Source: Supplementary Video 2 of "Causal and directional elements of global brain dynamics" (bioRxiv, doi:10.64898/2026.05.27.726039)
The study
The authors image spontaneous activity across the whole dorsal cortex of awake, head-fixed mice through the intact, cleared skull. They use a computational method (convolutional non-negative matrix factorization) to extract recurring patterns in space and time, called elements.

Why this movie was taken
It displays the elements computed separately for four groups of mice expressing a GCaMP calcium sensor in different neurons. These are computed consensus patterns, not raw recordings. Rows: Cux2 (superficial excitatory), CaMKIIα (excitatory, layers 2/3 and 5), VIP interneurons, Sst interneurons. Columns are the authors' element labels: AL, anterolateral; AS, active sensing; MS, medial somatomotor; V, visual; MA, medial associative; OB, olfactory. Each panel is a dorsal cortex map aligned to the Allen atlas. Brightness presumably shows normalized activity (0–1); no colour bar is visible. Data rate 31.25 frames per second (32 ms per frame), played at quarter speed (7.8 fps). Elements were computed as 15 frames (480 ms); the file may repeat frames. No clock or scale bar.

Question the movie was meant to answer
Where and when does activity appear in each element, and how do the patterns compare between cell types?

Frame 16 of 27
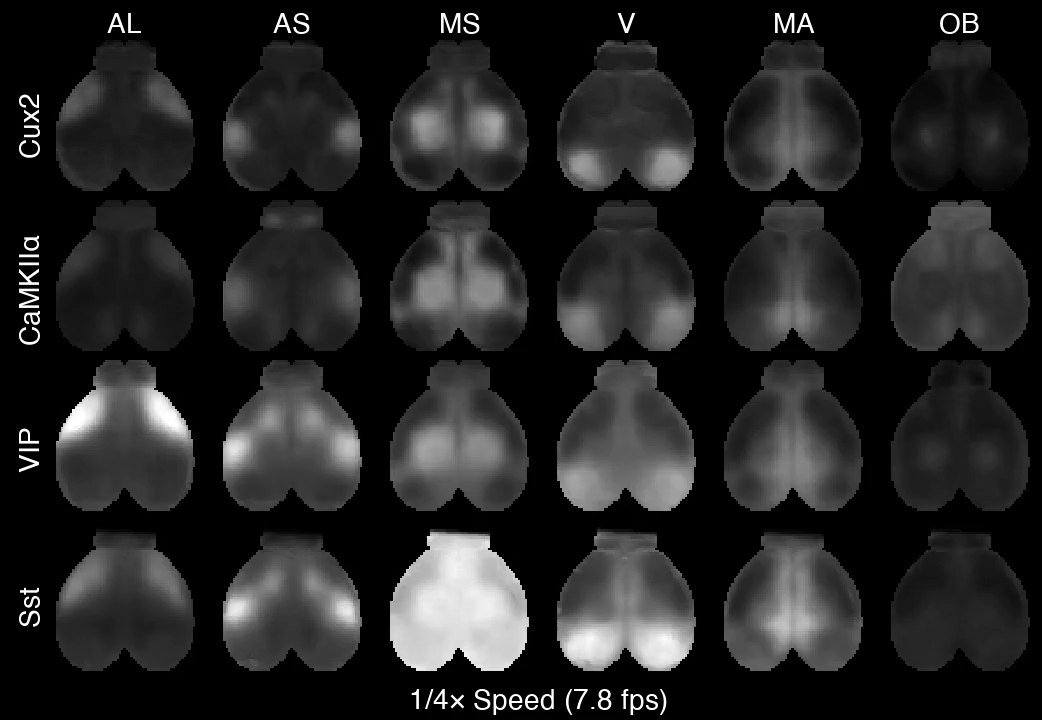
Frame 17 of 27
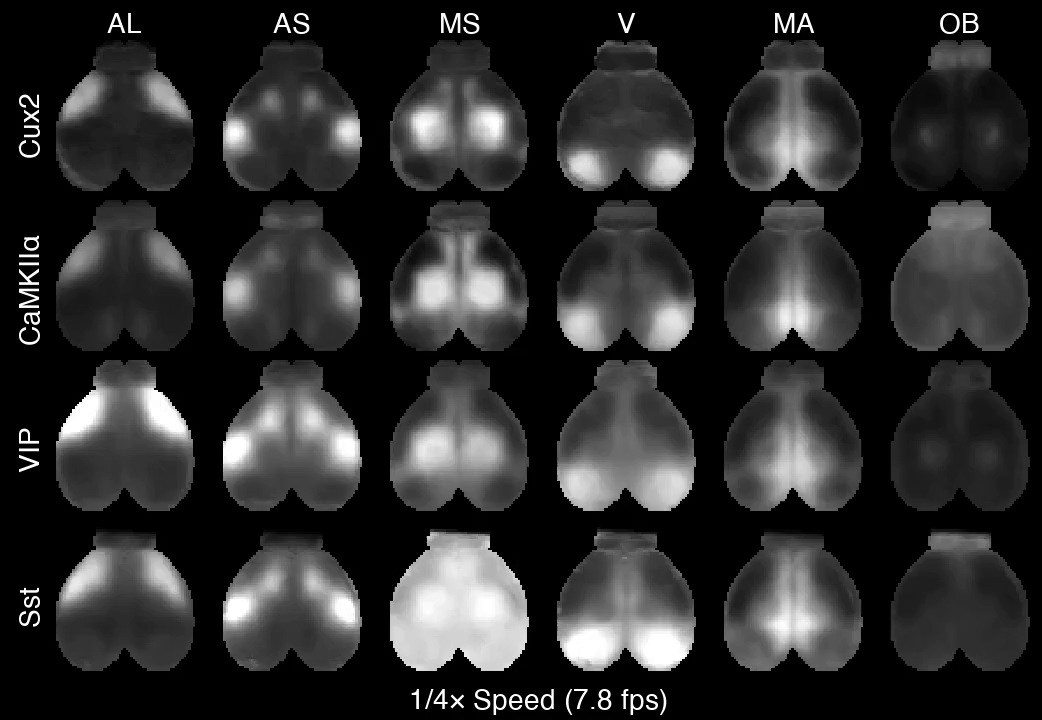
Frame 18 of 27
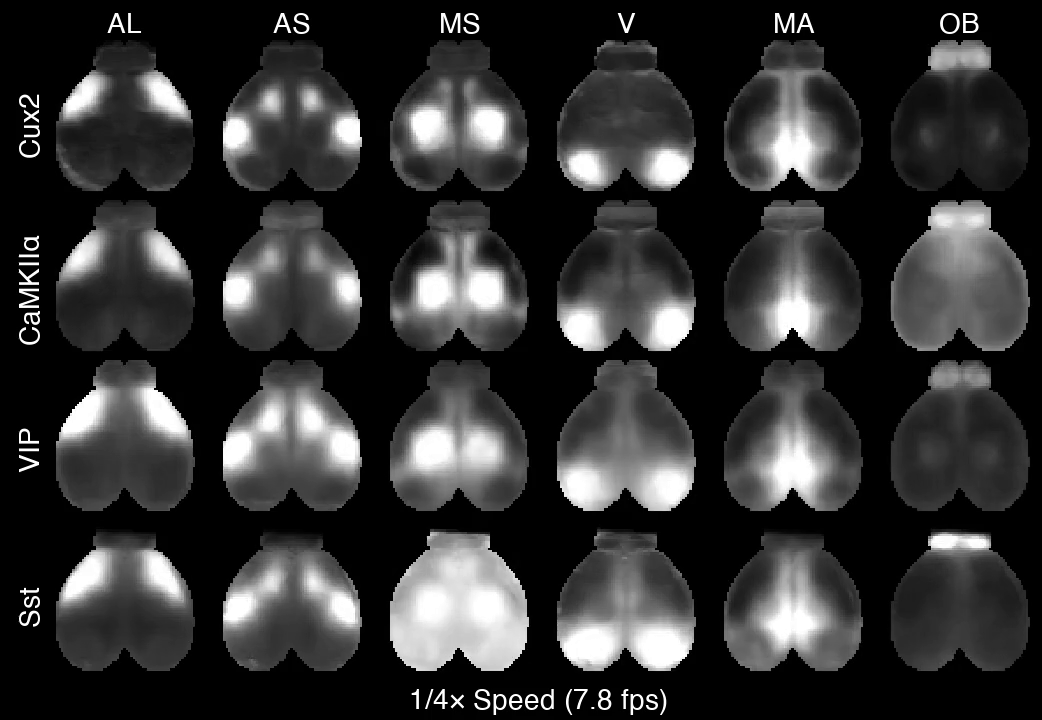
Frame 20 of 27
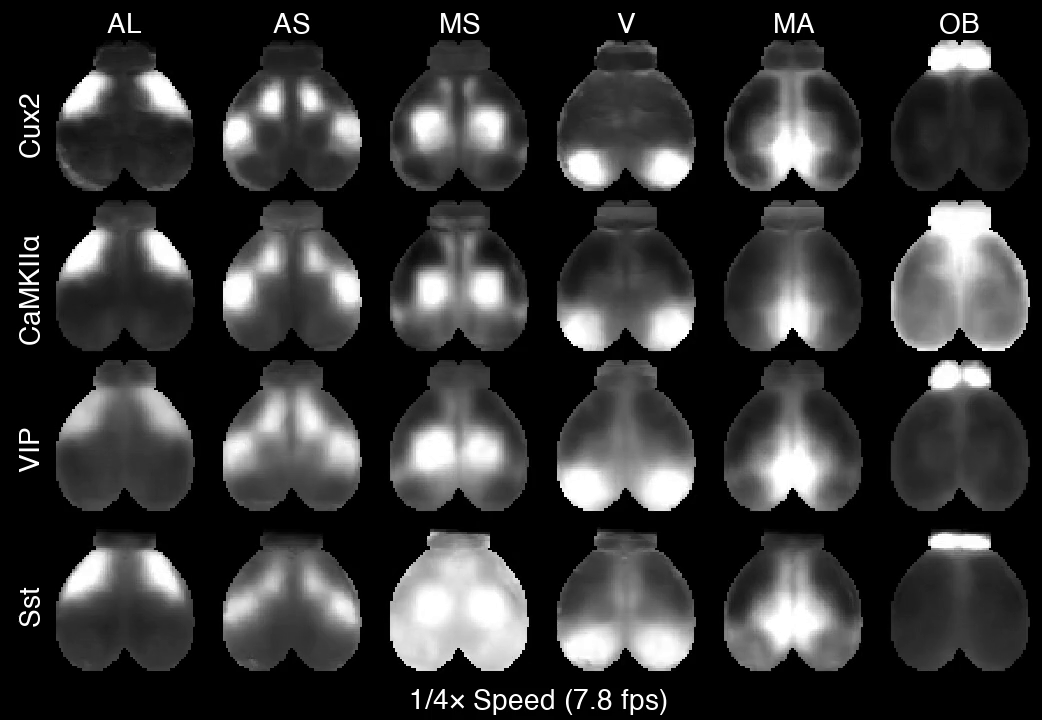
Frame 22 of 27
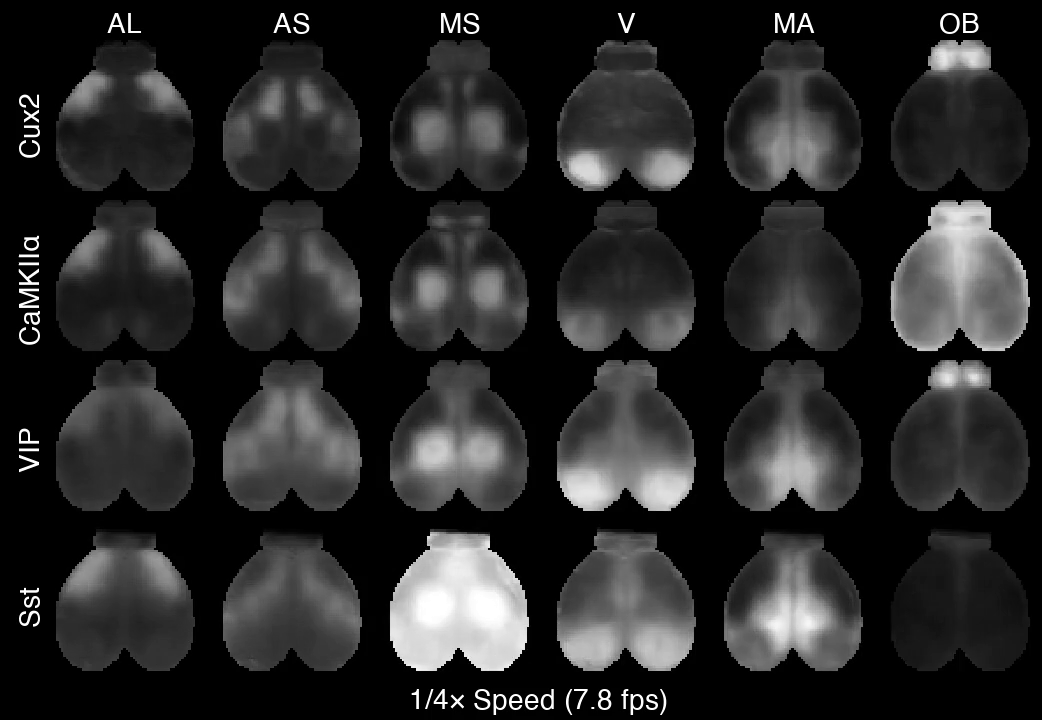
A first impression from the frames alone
Lateral-to-frontal order in AS is shared by all four cell classes and appears in both rise and fall. Seen: at frame 16 the frontal pair lags the lateral patches in every class. By frames 20-21 the Cux2 frontal pair matches or exceeds the lateral patches, and at frames 22-23 it outlasts them. In VIP and Sst mice the tissue between the two sites is also bright, so the shift is not a clean jump between two foci. Known: whisker sensory cortex projects strongly to whisker motor cortex. Inference: this is a sensory-to-motor sequence in which inhibitory cells are recruited at both ends, rather than one site driven with unequal gain, because the order repeats in the decay. Slower frontal kinetics or a common slow input remain possible.

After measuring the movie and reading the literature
Whisker sensory patch leads motor patch, as published
In the averaged whisker pattern the sensory patch leads the motor patch by roughly 17 to 30 thousandths of a second in all four groups of mice shown (two excitatory, two inhibitory), an order the authors already report.

What could not be tested comes first: no silencing, no single events and no per-mouse traces are available, and the raw-movie lag test failed its own control. Each panel is an average of many sessions.

Within that limit the reader's observation is right. In the whisker pattern (AS) the lateral sensory patch brightens before the frontal patch in 4 of 4 groups. At frame 16 frontal brightness is lower in every row. By frame 21 Cux2 and VIP have crossed over and frontal outlasts lateral; CaMKIIa and Sst end in near ties.

The display clips at white, which alone lengthens the rise lag and shortens the fall lag by 5-14 ms. A fit ignoring clipped samples gives peak delays of 25-30 ms in Cux2, 17 in CaMKIIa, 18 in VIP and 20-22 in Sst, positive on both flanks in 8 of 8 hemispheres. These are at or below one 32 ms frame; left-right differences reach 10 ms on the fall.

The argument against unequal gain is sound: the brighter lateral patch should then fall last, and does not. But the fall is no second test of direction, because the data were filtered at 0.5-4 Hz. Slower frontal kinetics give the same sign and predict a fall lag about three times the rise lag. Cux2 and CaMKIIa do not show that; VIP and Sst lean toward it (1.4-2.0 times), as do amphetamine and delta voltage. So kinetics stay open, mainly for the inhibitory rows.

The order is not universal. It holds in 3 of 4 drug conditions, is weak under ketamine with no fall lag, and is clear in 1 of 4 voltage bands. Lateral light stimulation is followed by frontal signal, but lateral then outlasts frontal.

Seen: activity at both sites, lateral first, in separate VIP and Sst cohorts. Untested: transmission along sensory axons, and timing between cell types, since these are different mice with separately aligned elements. VIP and Cux2 AS were also merged by hand from left- and right-dominant elements.

The authors report the core: AS starts in vS1 and recruits vM1, with a 30 ms lead, plotted for every class and probed by stimulation. I found no printed clipping-corrected lag per class, nor comment on the weaker ketamine lag; the latter is one element near the noise. This is an already reported result with small residual interest. The decisive test is per-mouse lag on unfiltered traces with vS1 silenced.

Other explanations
1. Slower frontal sensor or circuit kinetics (about 20%). For: simulated slower decay or rise through the 0.5-4 Hz filter makes the same order, with fall lag 2.6-3.4 times rise lag. VIP and Sst (1.4-2.0), amphetamine (2.1-4.8) and delta voltage (about 3-4) lean that way. Against: Cux2 and CaMKIIa are near 1 (0.9-1.2), as are saline and diazepam (1.1-1.6).
2. Common slow or subcortical input reaching frontal cortex later (about 10%). Not excluded; stimulation shows sufficiency, not use.
3. Display clipping or unequal gain. Real bias of 5-14 ms but wrong sign on the fall; rejected as sole cause.
4. Consensus averaging. VIP and Cux2 AS were merged by hand from left- and right-dominant elements, so bilateral synchrony is partly constructed; within-hemisphere order is not obviously made by this.
5. Residual blood-volume signal shared by lines. Against: 405 nm regression and the delta voltage lead. Not fully excluded in the sparse lines.
6. Optical scatter may explain part of the bridge in VIP and Sst, not a delayed second maximum.

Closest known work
Nearest: the source preprint itself (opened): same movie, order and cell-class claim. Left as new: only clipping-corrected lags per class and the weaker ketamine lag.
PMC12871110 (opened at search terms): seqNMF motifs of 0.4-4 Hz cortex-wide calcium signals in Shank3 mice. Same method; the passages read have no VIP or Sst comparison and no vS1-to-vM1 lag.
PMC8788860 (opened at search terms): layer 2/3 neurons of whisker sensory cortex that project to whisker motor cortex. Same pathway; excitatory cells only, two-photon, no cortex-wide order.
PMC11469677 (not opened, abstract opening only): class-specific long-range axons of excitatory whisker-cortex neurons; anatomy.
MacDowell and Buschman 2020 and Mohajerani et al. 2013 are cited by the source; not opened, and the searches did not return them.
Eight searches of titles and abstracts; none returned AS timing in separate VIP and Sst cohorts.

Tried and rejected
Raw half-maximum timing as final estimate: biased by clipping.
Larger excitatory rise lag (28-33 against 14-23 ms) as a class difference: after fitting, CaMKIIa (17) is like VIP (18) and Sst (20-22); only Cux2 stands out, without error bars.
Measurements against the reading: raw fall lag in Video 4 is positive in only 4 of 8 hemispheres (fit 6 of 8). Voltage fit: peak lag positive in 4 of 8 hemispheres, rise in 3 of 8 (theta and beta rise -11 to -18 ms, lateral later), fall in 8 of 8; delta raw fall is negative. In Video 3 the left frontal spot already rises in the first frame of the left lateral response, lateral outlasts frontal, and frontal stimulation spreads widely toward lateral cortex, so the asymmetry is not clean by eye.
Raw Video 1 cross-spectrum gave 14-20 ms vS1 lead, but a synthetic 30 ms lag was recovered as -0.1 ms, so it is not used.
Video 3 colour decoding fits inferno poorly (error 32-44) and magma better (5-18), so only coarse order is used.

